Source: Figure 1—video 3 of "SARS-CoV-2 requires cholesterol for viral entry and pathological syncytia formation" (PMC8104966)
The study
The authors co-culture human U2OS osteosarcoma cells stably expressing the human receptor ACE2 with U2OS cells stably expressing SARS-CoV-2 spike. They use live microscopy and drug and mutant tests to study how the two proteins interact across neighbouring cells and what governs membrane fusion.

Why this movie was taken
It is part of the basic description of the co-culture. An ACE2-mCherry cell (magenta) was added to an already plated monolayer of cells expressing full-length spike-GFP (green). Each colour reports the tagged protein itself; overlap of the two looks white. No drug is described. Single panel, live laser-scanning confocal imaging (60x oil lens, 37°C). The printed clock (hours:minutes:seconds) gives time since plating of the ACE2 cell and runs from 00:22:16 to 05:22:56; 477 frames, so about 38 s apart on average if evenly spaced. Scale bar 10 µm.

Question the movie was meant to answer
What happens to the ACE2 cell, the neighbouring spike cells and the two tagged proteins after they meet, where and when?

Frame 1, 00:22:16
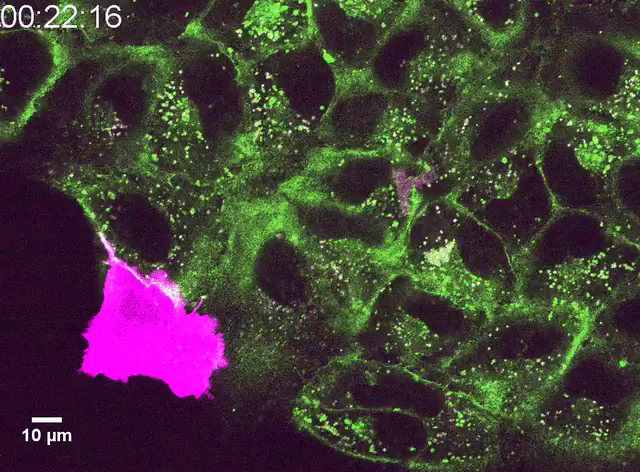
Two cell populations display the halves of a viral entry machine on opposing membranes. Spike is a trimeric fusion protein. In other work, furin can cleave it in the producing cell, and ACE2 binding and further proteolysis then prime its S2 part to insert a fusion peptide and refold, pulling two membranes together. When spike sits on a cell rather than a virion, the same reaction can merge whole cells into a syncytium. The experiment asks how contact proceeds from binding to fusion, and where each tagged protein goes.

At 22 minutes, the ACE2 cell has attached and spread at the free edge of the spike monolayer, with ruffled, spiky margins. Binding has probably begun: ACE2 and spike overlap along the shared border and on a thin extension along the neighbour's edge, while a short ACE2 protrusion reaches over the adjacent cell. Overlap alone cannot separate binding from overlapping membranes, and the ACE2 signal is saturated. Spike cells hold protein at their borders, in a diffuse cytoplasmic pool, probably ER, and in perinuclear vesicles. Some vesicles show both signals far from the contact, so they may be autofluorescent lysosomes rather than transferred ACE2. ACE2 has not visibly flooded the neighbours, so there is no sign of fusion yet.

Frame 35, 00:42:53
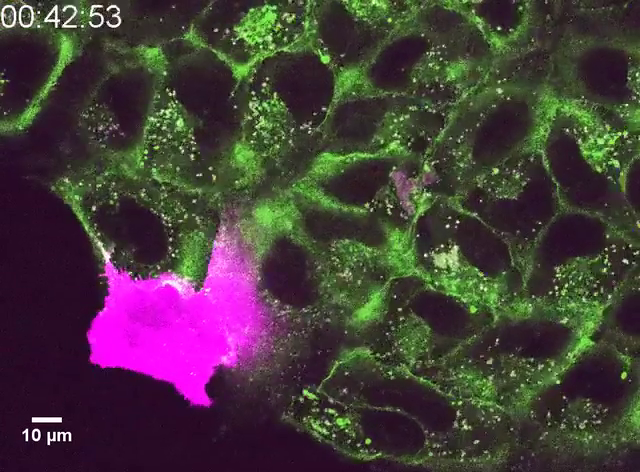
The ACE2 cell has probably fused with the spike cell to its right. Its short protrusion, with spike overlapping ACE2 at the tip, persisted past 32 minutes. By 36:06 a small diffuse ACE2 patch had replaced it, and by 39:05 ACE2 was flooding the neighbour from there. Spike bound at that tip may therefore have refolded and opened a fusion pore, letting ACE2, a transmembrane protein, diffuse through the joined plasma membranes. The fading gradient supports this: a crawling lamella would keep a sharp ruffled edge. ACE2 travels roughly 20–25 µm in several minutes, plausible for lateral diffusion in a membrane.

The spread stops along a straight line, probably the border with the upper-left spike cell. That cell keeps its ACE2–spike overlap but has not visibly received ACE2, so broad contact alone has not yet produced fusion. The two nuclei remain apart, and saturated ACE2 hides any spike moving the other way.

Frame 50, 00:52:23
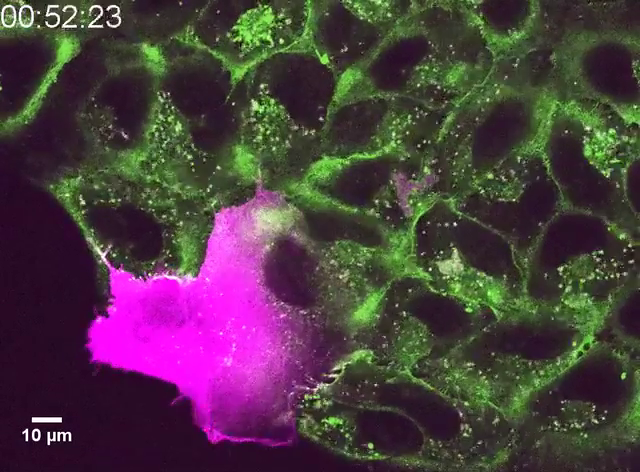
The fused neighbour is filling with ACE2, which strengthens the case for full membrane continuity. From the junction, ACE2 spreads as a fading gradient around the recipient's nucleus and, by about 50 minutes, reaches its free lower edge, outlining a thin margin that was nearly invisible before. Covering roughly 25 µm in ten minutes implies a diffusion coefficient of a few tenths of a µm²/s, plausible for a membrane protein.

The recipient's juxtanuclear spike pool, probably ER or Golgi, turns whitish in place, so ACE2 either mixes into these membranes or overlies them. A continuous ER could carry some ACE2, while the dark nucleus shows that it stays out of the nucleoplasm. The donor's nucleus now shows faintly, probably as ACE2 dilutes below saturation.

ACE2 now reaches new spike neighbours: white, spiky overlap appears at the lower-right border, probably fresh ACE2–spike contacts. The upper-left cell keeps its overlap but still excludes ACE2, and no second fusion is evident.

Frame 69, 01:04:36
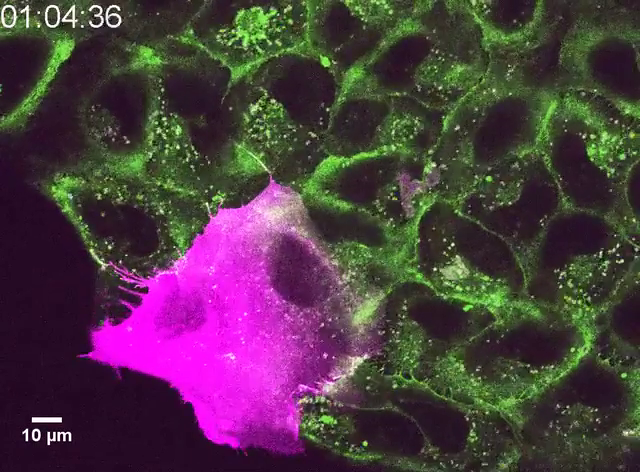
The fused pair is becoming one cell in its membrane distribution and its shape, though the two nuclei stay about 40 µm apart. ACE2 keeps equilibrating through the recipient. The gradient softens, signal reaches the recipient's far border, and a haze now covers its nucleus, probably from ACE2 in membranes above or below it. The donor's nucleus shows more clearly, consistent with further dilution. The juxtanuclear spike pool loses its compact outline, suggesting that its membranes are dispersing or mixing with the donor's.

The edge facing the upper-left spike cell is remodelled. The syncytium fills its concave corner while pulling back at the outer end, leaving thin ACE2 strands, probably retraction fibres still held at adhesions or ACE2–spike contacts. Shared cortical tension could straighten the edge this way. A spike-rich tether lengthens at the apex.

Overlap persists at the lower-right border, where a faint ACE2 haze lies just beyond it. This may be a thin overlapping lamella or early transfer; a second fusion is not established.

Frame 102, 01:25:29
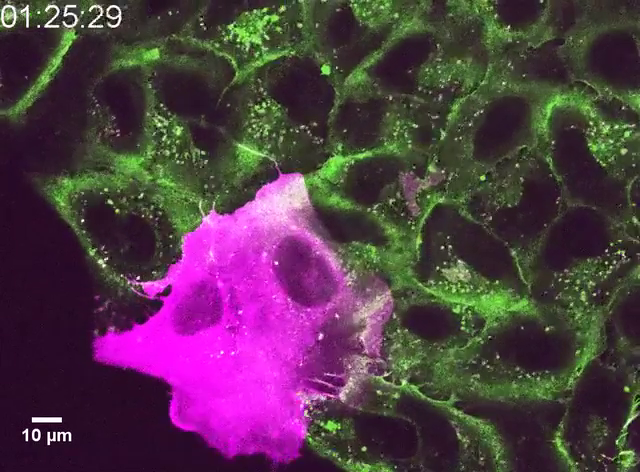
The syncytium is still pooling its parts. ACE2 now fills most of the recipient's side, and both nuclei stand out sharply. The donor nucleus has moved about 6 µm away from the free edge, but the recipient's nucleus has moved about 4 µm the same way, so the gap between them closes only from about 40 to 37 µm. Shared cytoplasmic drift or traction toward the monolayer probably accounts for most of this, though in other syncytia microtubules and dynein gather nuclei.

On the monolayer side, the spike-rich strip at the recipient's far margin gradually turns whitish and becomes part of a broader ACE2-positive sheet. Its distinct, ruffled edge suggests a lamella advancing beside or over neighbours rather than ACE2 flooding a third cell, so a second fusion remains unproven. Behind it a dim zone opens, crossed at its lower end by ACE2 strands, perhaps stretched membrane ties as that region thins or pulls back.

At the free side, the outer tip loses its spikes while rounded lobes push out below. The retraction fibres toward the upper-left spike cell become fewer and merge into a small web; that cell still excludes ACE2.

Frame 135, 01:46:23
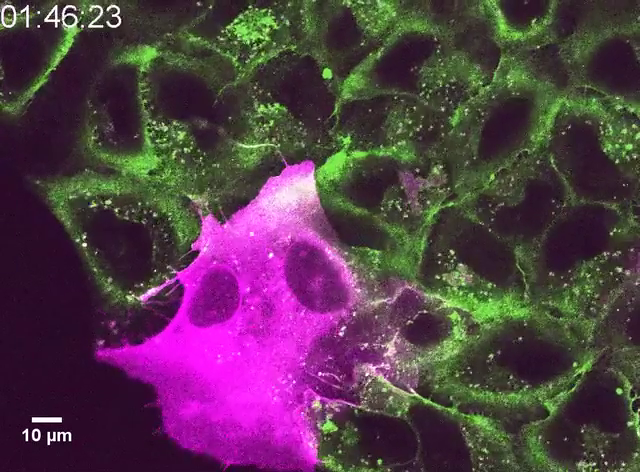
The syncytium has probably taken in a second spike cell, the small one beside the first recipient. Around 01:30 the ruffled edge of the ACE2 sheet dissolves, and ACE2 passes it and spreads around that cell's nucleus as a falling gradient. It stops at the cell's own border with the next neighbour, and the nucleus stays dark. A lamella sliding over the cell would keep a leading edge, so entry through joined membranes fits better. Beyond the nucleus, ACE2's share of the combined signal climbs from about 0.2 to 0.4 by 01:45, while the cell beyond barely changes. Folded membrane and overlapping strands leave the exact start uncertain.

Both nuclei shift about 5 µm away from the free edge, but the gap between them narrows only from about 37 to 35 µm, which again looks more like shared drift or traction than active gathering. From about 01:36, a thin ACE2 rim outlines the donor nucleus, probably protein in the nuclear envelope and adjoining ER, revealed as saturation eases.

The edge facing the upper-left spike cell draws into a smooth, taut arc, and its outer protrusion thins into retraction fibres, as expected when contractile cortex pulls between fixed adhesions. That neighbour still excludes ACE2. The apex stays spike-rich, suggesting that spike is mixing incompletely.

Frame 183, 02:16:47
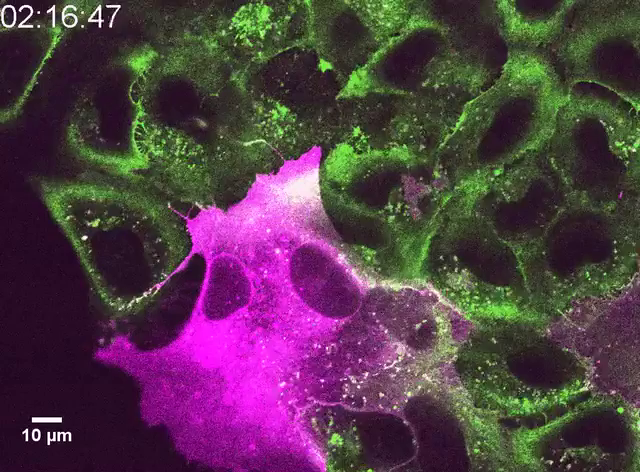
The syncytium has probably absorbed a third spike cell while its older edge contracts. Between about 01:48 and 01:56, the spike-rich strands between the small absorbed cell and the pair of spike cells below it break into double-positive puncta, perhaps internalised junction membrane. ACE2 then advances slowly into the pair member farther from the free edge and shows beside its nucleus by 02:17. Its partner stays sealed: a continuous ACE2 line wraps it and runs between the two nuclei, so close contact again has not ensured fusion.

The small absorbed cell now carries ACE2 out to its far margins, with lobes about 15 µm past its nucleus and ACE2–spike overlap along the upper edge. The softer step down from the bright body supports continuous membrane there, though thin overlapping sheets probably contribute.

A separate ACE2-positive sheet enters from the far side of the monolayer just before 02:00 and advances at roughly 1 µm/min or less, a crawling pace, until it lies against a lower-right spike cell. It probably belongs to another ACE2 cell or syncytium, since no visible bridge links it to this one.

Facing the upper-left spike cell, the taut arc draws back against the donor nucleus, which becomes pointed, suggesting cortical tension deforms it. ACE2-positive remnants remain along that neighbour's edge, yet it still excludes ACE2. Both nuclei now have ACE2 rims, and the gap between them is about 34 µm.

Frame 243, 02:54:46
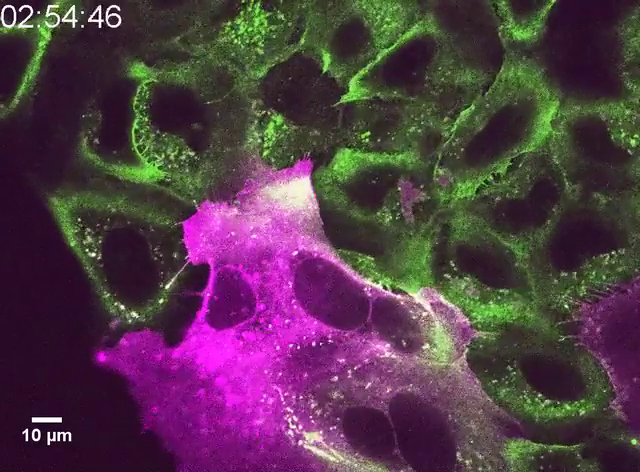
The syncytium is now recruiting further spike cells. The still-sealed member of the lower pair, nearer the free edge, probably fuses between about 02:23 and 02:29: the ACE2-lined border that had isolated it breaks down, and by 02:35 its cytoplasm carries mixed ACE2 and spike. Its nucleus abuts that of its partner, whose cytoplasm already held ACE2. Spike-rich streaks persist along the old junction, so mixing is incomplete.

The small absorbed cell's nucleus now looks larger, has an ACE2-positive rim and presses against the first recipient's nucleus, as expected if it now lies within the same cytoplasm. Nuclei are gathering on this side, probably through microtubules and dynein, while the donor nucleus stays apart, about 34 µm from the first recipient's.

From about 02:48, a diffuse ACE2 haze spreads beyond the upper edge into the cell above, and by 02:54 that ruffled margin has partly dissolved. This resembles the first fusion and is probably another pore opening. The upper-left cell, now tied by a thinning strand, still excludes ACE2, so long contact alone remains insufficient. The separate far ACE2 sheet, after lying along the lower-right spike cell with overlap at their border, retracts and leaves fibres without visible transfer.

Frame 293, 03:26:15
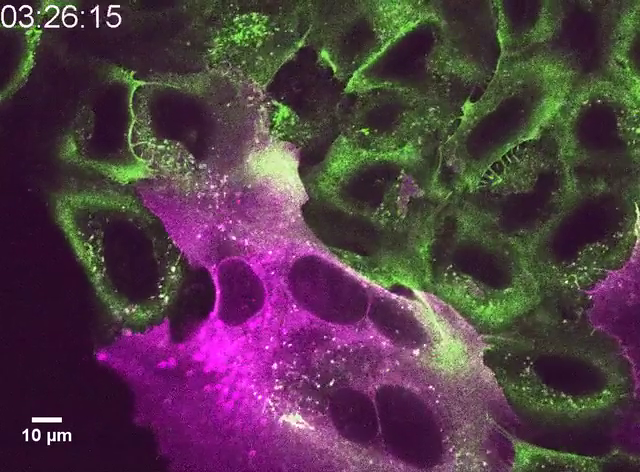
The syncytium has very probably absorbed the cell above, strengthening the earlier call. The ruffled ACE2 border between them breaks down by about 03:05–03:10, and a falling ACE2 gradient then extends past that cell's nucleus, with no moving lamellar edge. Scattered puncta, many carrying both proteins, appear along the old junction and may be internalised ACE2–spike membrane. The spike-rich patch at the apex shifts upward and loses some of its ACE2 share, consistent with ACE2 diluting into a larger membrane while spike stays clustered.

Nuclei now converge: the donor nucleus moves inward and its gap to the first recipient's nucleus closes from about 34 to 30 µm, while the lower pair shifts roughly 7 µm inward. This again fits microtubule-based gathering, though cortical contraction could contribute.

ACE2-positive membrane extends along the upper-left cell's edge, and the thin strand to that cell is lost by 03:26. That cell still excludes ACE2. The lower-right margin smooths and expands.

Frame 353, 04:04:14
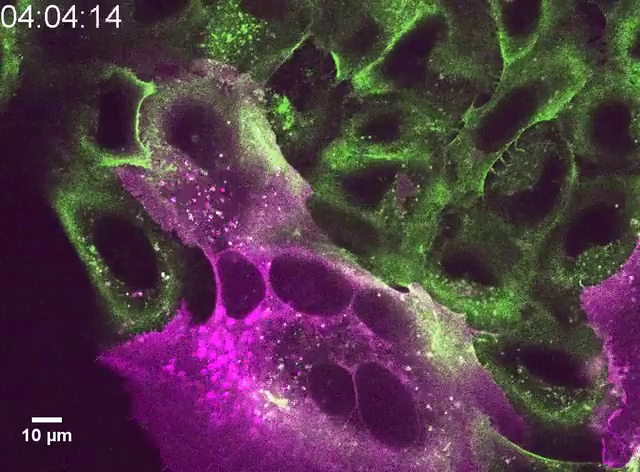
The syncytium is mostly consolidating, and no new fusion is evident. Its nuclei draw together: the donor and first recipient nuclei close from about 30 to 24 µm, nearly touching, while the lower pair moves roughly 10 µm inward and the absorbed upper cell's nucleus shifts about 7 µm toward the main body. This movement from several directions fits active gathering, probably by microtubules and dynein, better than one-way drift.

Membrane mixing also continues. The compact spike-rich patch stretches along the upper cell's margin, and that cell looks more evenly double-positive. In the former junction, puncta become larger and more distinct, some mainly ACE2, others carrying both proteins; these could be endosomes collecting junction membrane. The round ACE2-rich bodies beside the donor nucleus sharpen but hardly change in number. They have emerged as ACE2 saturation eased, and ACE2 cells in the companion recording hold similar bodies before they fuse, so they are probably endolysosomes the donor brought with it rather than a product of fusion.

An ACE2-positive lobe extends along the upper-left cell, which still excludes ACE2. The far ACE2 sheet has resumed advancing and again contacts the lower-right spike cell.

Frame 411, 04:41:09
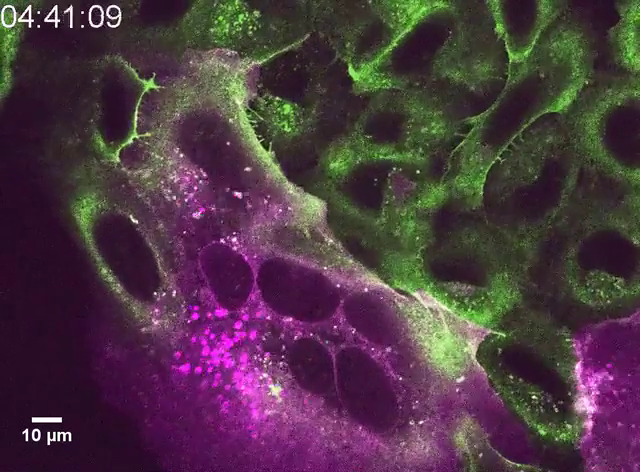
The upper-left spike cell has very probably fused at last, about four hours after contact, so its earlier resistance was a delay rather than a block. The change starts at its lower border: between 04:10 and 04:16 the abutting ACE2 lobe dims and loses its edge, then ACE2 fills the dark zone beside the donor nucleus. The upper ACE2 lobe keeps its border until about 04:28 and fades by 04:34, when diffuse ACE2 reaches that cell's perinuclear region. A focal shift may contribute, but would not readily explain this sequence. Its perinuclear spike pool persists, so mixing is incomplete.

The donor–first recipient nuclear gap stays near 24 µm, while the clustered nuclei shift roughly 4–8 µm toward the new partner, whose nucleus barely moves. Large ACE2-rich bodies separate and spread, possibly endolysosomes.

The small spike cell above still excludes ACE2 and pulls its border into spiky fibres. Where the far ACE2 sheet meets the lower-right spike cell, double-positive membrane and puncta accumulate, suggesting ACE2–spike clustering or uptake without visible fusion there.

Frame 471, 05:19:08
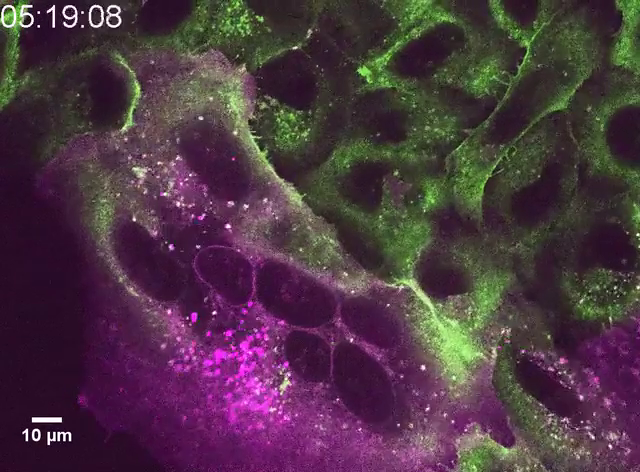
The lower-right spike cell has very probably fused with the far ACE2 cell or syncytium, making this a second fusion site. The ACE2–spike overlap along their border first gathers into a compact patch by 04:47, holds until about 05:00, then breaks into puncta by 05:06. By 05:19 double-positive puncta surround the nucleus. Between them, diffuse ACE2 has risen from about 0.2 to 0.45 of the combined signal as a falling gradient from the far cell, while untouched neighbours stay unchanged. The puncta may be internalised junction membrane; some clustering and uptake could precede fusion. A rim of this cell facing the main syncytium keeps its sharp border.

The main syncytium's border with the spike cell just above this site also breaks down from about 04:56. Its spike-rich patch brightens and becomes continuous with that neighbour. ACE2 then tints the neighbour faintly out to its own edges and no farther, so this is probably another fusion that delivers spike. Its slight ACE2 gain is expected from a donor region already rich in spike and poor in ACE2.

The late-fused upper-left cell now mixes more evenly, and its nucleus closes on the donor's from about 33 to 25 µm, supporting fusion and active gathering. ACE2-rich bodies regroup beside the clustered nuclei. The small spike cell above still appears to exclude ACE2, its spiky border now smooth.

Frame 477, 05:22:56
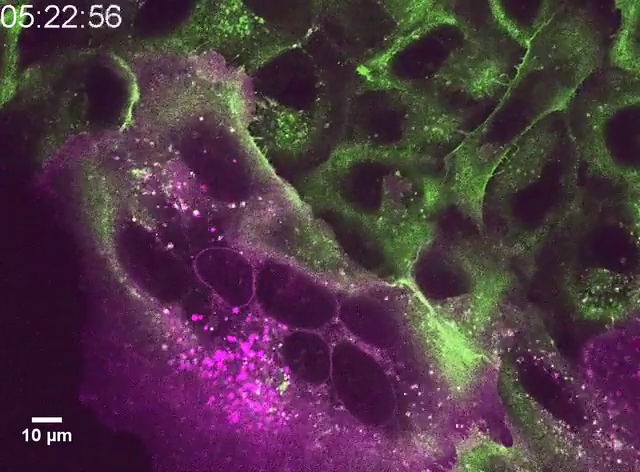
No new fusion is visible in these last four minutes. The syncytium holds together as one membrane system with seven clustered nuclei, the donor's and one from each of six absorbed spike cells; the neighbour above the lower-right cell would make eight. The inner nuclei are packed nearly side by side and no closer than before, so their gathering has slowed or reached a resting arrangement.

The large ACE2-rich bodies jostle by a micrometre or so yet stay pooled beside the nuclei, as endolysosomes held near a microtubule-organising centre would. The donor nucleus keeps its ACE2 rim.

Mixing remains incomplete. The spike-rich patch stays bright where it joins the neighbour above the lower-right cell, and that neighbour keeps only a faint ACE2 tint, so its fusion is probable rather than certain. At the far site, double-positive puncta still surround the spike cell's nucleus. Diffuse ACE2 continues to grade into that cell from the far sheet, which keeps fusion the best reading, although the sheet retains a clear edge where it faces other, unfused cells. The small spike cell above still appears to exclude ACE2.

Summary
Spike on one cell binds ACE2 on its neighbour. Once primed, spike can refold and merge the two membranes, so neighbours become a syncytium. At 00:22 an ACE2 cell touched the monolayer, with the two proteins overlapping along the border and on a short protrusion. From about 00:36–00:39, ACE2 flooded one neighbour from that protrusion and then equilibrated over tens of minutes. More spike cells probably or very probably joined, one at a time: the small adjacent cell from about 01:30, the farther cell of the lower pair around 01:48–02:00, its partner around 02:23–02:29, the cell above around 02:48–03:10, and the long-contacted upper-left cell around 04:10–04:34. ACE2 was diluted across the growing cell, while some spike stayed patchy. The syncytium retracted, advanced and rounded out as one unit, and by 04:04 its inner nuclei had gathered, probably pulled by microtubules and dynein. By 05:22 it held seven nuclei beside pooled ACE2-rich bodies, and from about 04:56 it was probably joining another neighbour. A separate ACE2 sheet very probably fused with the lower-right spike cell around 05:00.

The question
Partly answered. The movie clearly shows the ACE2 cell merging with spike neighbours into a growing multinucleate syncytium: contact at 00:22:16, ACE2 shared across two nuclei by 01:04:36, and clustered nuclei by 04:04:14 and 05:22:56. ACE2–spike overlap forms at borders within the first 22 minutes, and the first fusion begins at a small protrusion about 15 minutes later. ACE2 then spreads through joined membranes as a soft gradient that stops at the new partner's own border, and puncta carrying both proteins mark former junctions. Later fusion times are less certain because lamellae can overlap neighbours. Saturated ACE2 hides early spike movement, and overlap does not prove binding. With no control or drug, spike's requirement is untested here.

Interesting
1. Contact does not set fusion time. The first neighbour fused within about 40 minutes of plating, whereas the upper-left cell kept its overlap for about four hours, and the lower-right cell met the far ACE2 sheet by about 02:17 but fused only near 05:00. Surface spike, its cleavage, receptor clustering or cortical tension could be limiting; in other cells, heparan sulfate promotes ACE2 clustering and speeds pore formation (PMC10507024). The delay is fairly certain, its cause unknown. Test: measure surface spike and furin cleavage per cell, or relax myosin, and compare fusion delays.

2. ACE2-rich bodies gather beside the nuclei, becoming distinct by about 02:55 as saturation eases and then staying similar in number. The companion recording shows such bodies in an ACE2 cell before fusion, so the donor probably brought them. They may be endolysosomes; mCherry can be cut from a fusion protein there (PMC3931630), so the signal may not be intact ACE2. Pooling is clear, identity a guess. Test: LAMP1 labelling, acid-stable tags on both proteins, and acidification inhibitors.

3. The donor nucleus keeps the clearest ACE2 rim at 05:22, although the cells share membrane. Another companion recording shows a similar rim in an ACE2 cell still joined to a spike cell only by contacts, so the donor may simply retain an older envelope and ER pool. New ACE2 made nearby or focal plane could also explain it. Confidence is low. Test: z-stacks, ACE2 RNA FISH, and translation block with photobleaching of the rim.

